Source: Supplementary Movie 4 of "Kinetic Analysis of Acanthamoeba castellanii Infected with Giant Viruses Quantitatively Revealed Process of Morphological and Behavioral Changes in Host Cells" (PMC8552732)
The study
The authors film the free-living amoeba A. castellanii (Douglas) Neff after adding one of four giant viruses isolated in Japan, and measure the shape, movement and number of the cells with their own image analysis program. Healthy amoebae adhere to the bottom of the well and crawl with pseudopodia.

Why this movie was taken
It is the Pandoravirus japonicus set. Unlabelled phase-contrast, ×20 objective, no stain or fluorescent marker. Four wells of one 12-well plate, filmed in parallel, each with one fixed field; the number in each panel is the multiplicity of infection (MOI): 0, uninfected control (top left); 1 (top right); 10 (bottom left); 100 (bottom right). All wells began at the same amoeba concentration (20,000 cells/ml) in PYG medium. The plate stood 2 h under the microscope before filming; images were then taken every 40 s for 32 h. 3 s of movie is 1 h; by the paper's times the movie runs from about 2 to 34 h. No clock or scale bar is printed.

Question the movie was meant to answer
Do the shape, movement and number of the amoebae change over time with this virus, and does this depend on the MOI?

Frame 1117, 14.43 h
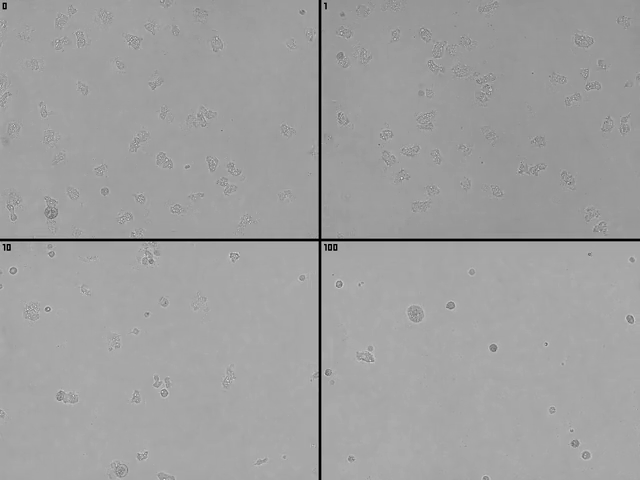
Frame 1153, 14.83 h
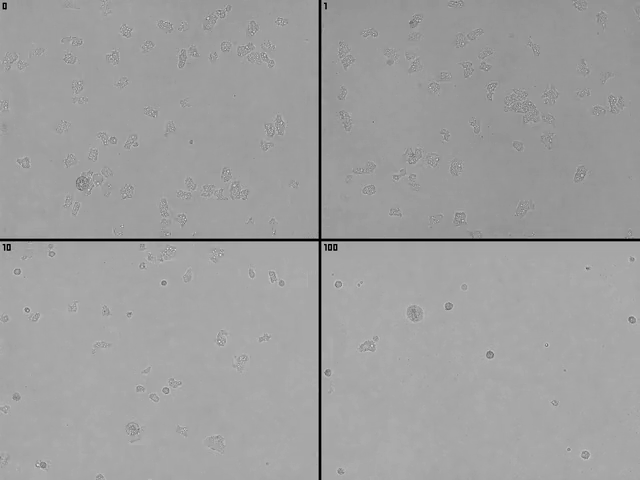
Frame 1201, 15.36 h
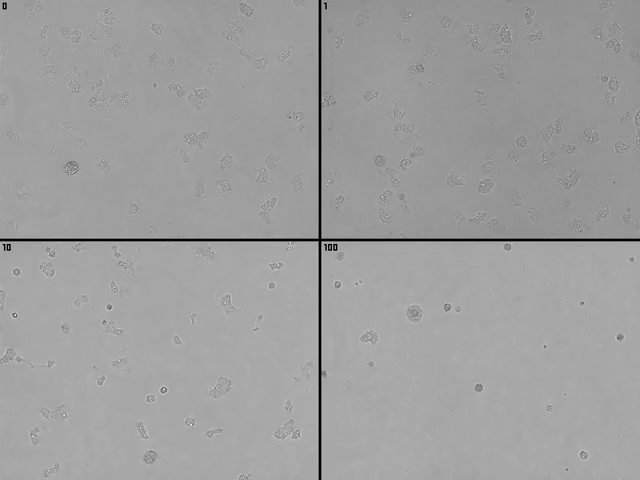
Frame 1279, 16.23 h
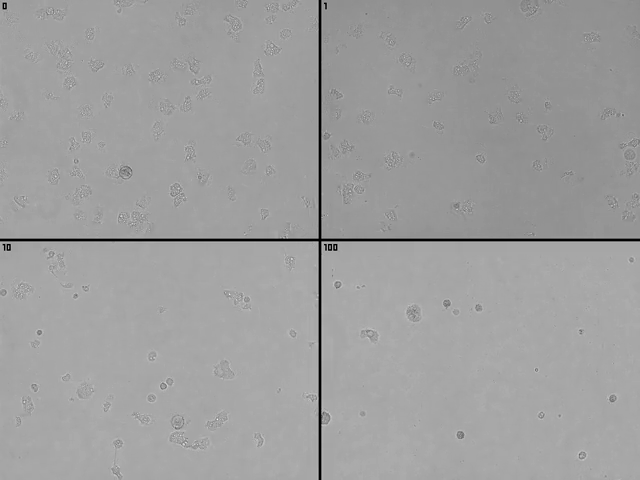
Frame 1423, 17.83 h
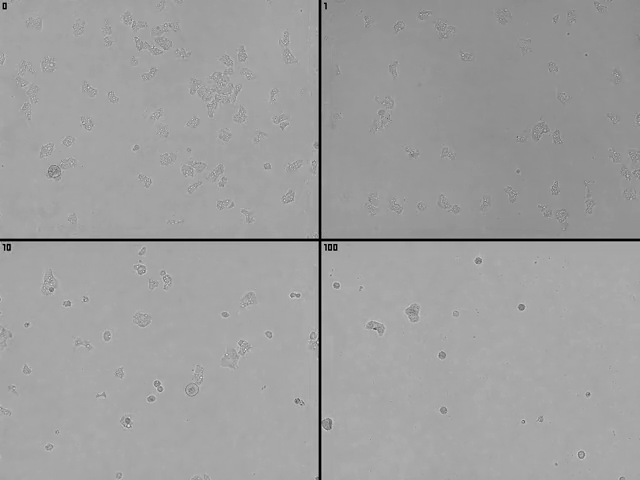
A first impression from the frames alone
Fine specks build up only after the amoebae stop crawling: released virions, or particles that are no longer grazed?. Seen: specks multiply at MOI 100 from about 14 h to roughly tenfold by 22-24 h, then level off. They rise at MOI 10 only from about 29 h, and no comparable rise was noted in the control. In both wells they follow general rounding by a few hours. Known: virions are about a micrometre long, and healthy amoebae engulf such particles. Inference: release from infected cells fits the dose order. A second reading is untested: crawling amoebae keep the floor clean, and specks gather once grazing stops. Input is also a puzzle, since MOI 100 implies about 100 particles per cell at the start, yet the floor looks nearly clean at 13 h. The input was therefore engulfed, stayed suspended or is not visible here.

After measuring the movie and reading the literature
Specks around dying amoebae: probably released giant virus
Fine specks do build up on the floor around dying infected amoebae, and they are most likely new Pandoravirus particles, as the source paper already says, pictures and counts, although this movie by itself cannot show them leaving the cells.

Healthy Acanthamoeba crawl over a clean floor. In the Pandoravirus well at MOI 100 that floor fills with tiny dark dots: 11 per field at 13 h, 93 at 23 h, 147 at 31 h. Grey level is steady and dots are refound in place 200 s later far above chance, so they are real objects. Noise and sign-flipped counts also go up late, but far less. At MOI 10 the movie shows only a small step after 29 h, ending no higher than the drifting control and MOI 1 at the loose threshold. The authors' count from original frames is clearer: the rise begins at about 12 h (MOI 100) and 23 h (MOI 10) and exceeds 1,500 objects (Fig. 6). A one-micrometre particle is below one pixel in the movie, so the movie runs late and low.

The test most needed for release came out negative. If cells shed the dots, dots should be denser around cells. In the MOI 100 well at 13-24 h, 8 of 96 cell-hours had a dot-rich surround, against 4.8 expected by chance, and none of 29 for large cells. One dense patch appeared beside two shrinking cells at 19-21 h, but I picked it after seeing the map. The movie therefore does not by itself show release; fast dispersal or lost resolution could hide it.

Other evidence favours virions. None of three other viruses at MOI 100 gives a comparable rise, although those cells also round up; mimivirus drifts from 10 to 20-28. The paper's Fig. 1 shows one cell with a plume of particles at 12.5 h. The MOI 10 well ends with about 1,800 small objects, above my estimate of 410 infectious units put in per field; an unknown excess of non-infectious particles would weaken this.

Loss of grazing remains open as a contributor. Amoebae slow and lose normal shape before the dots rise (Figs 3 and 8), and even arrival is what settling predicts. No well holds inert beads, and the other wells held no micrometre virions.

The main finding is not new. The source paper says that pandoravirus particles are visible in phase contrast, are released by gradually shrinking amoebae, and increase slowly and then rapidly; it plots this. Exit by exocytosis from 8 h, then lysis with about a hundred particles per cell, was described for other pandoraviruses (PMC5995976). What is left is a question, not a result: why so few particles are seen before 12 h at nominal MOI 100.

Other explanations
Loss of grazing, with inoculum or suspended virions settling unopposed: main cause about 7%; contributor perhaps 30%. For: movement at MOI 100 has fallen by about 10 hpi (Fig. 3) and normal cells are nearly gone by 10-11 hpi (Fig. 8), before specks rise at 12 h; specks are uniform, as settling predicts. Against: MOI 10 exceeds its nominal input and the MOI 100 well; the Fig. 1 plume. The three other movies do not test it, because their wells held no micrometre virions.
Debris of lysed cells: about 4%. Against: kyotovirus and medusavirus MOI 100 stay at 8-18. For: mimivirus, which lyses cells, rises from 10 to 20-28. Some larger objects are surely debris.
Focus, illumination or compression: <1% for the whole rise. Against: steady grey level, persistent specks, the authors' count from original frames. For a partial effect: noise and sign-flipped counts also go up.
Bacterial growth: <1%. The control shows no such rise in Fig. 6, and MOI 100 turns down.

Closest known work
Nearest: PMC8552732 (source; opened). Same wells, particles, curve and explanation. Left as new: only the questions of grazing and missing input, which I could not test.
PMC5995976 (opened): other pandoraviruses in A. castellanii; visible by light microscopy, exocytosis from 8 h, then lysis with about a hundred particles; no dose series or field counts in the passages read.
PMC10100661 (opened): same group, same virus; repeats that released particles are visible in phase contrast and may disturb analysis.
PMC6950457 (opened): two Japanese pandoraviruses; no release kinetics in the passages read.
PMC6988830 (search result only): earlier PKA3 motility paper.

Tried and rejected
Specks cluster at cells: rejected in a systematic test (8 of 96 against 4.8 expected; large cells 0 of 29) and in the distance test.
The patch beside two shrinking cells as proof of release: demoted, since the box was chosen after seeing the map.
Levelling off at 22-24 h: not so, counts rise again to 31 h.
Illumination step at 21 h as the cause: MOI 100 grey level does not change.
Sign-flipped counts as a clean noise control: they also rise, though much less.
First full-resolution run printed nothing; rerun at half sampling.
Literature search for clearance of virions by moving Acanthamoeba: nothing direct.

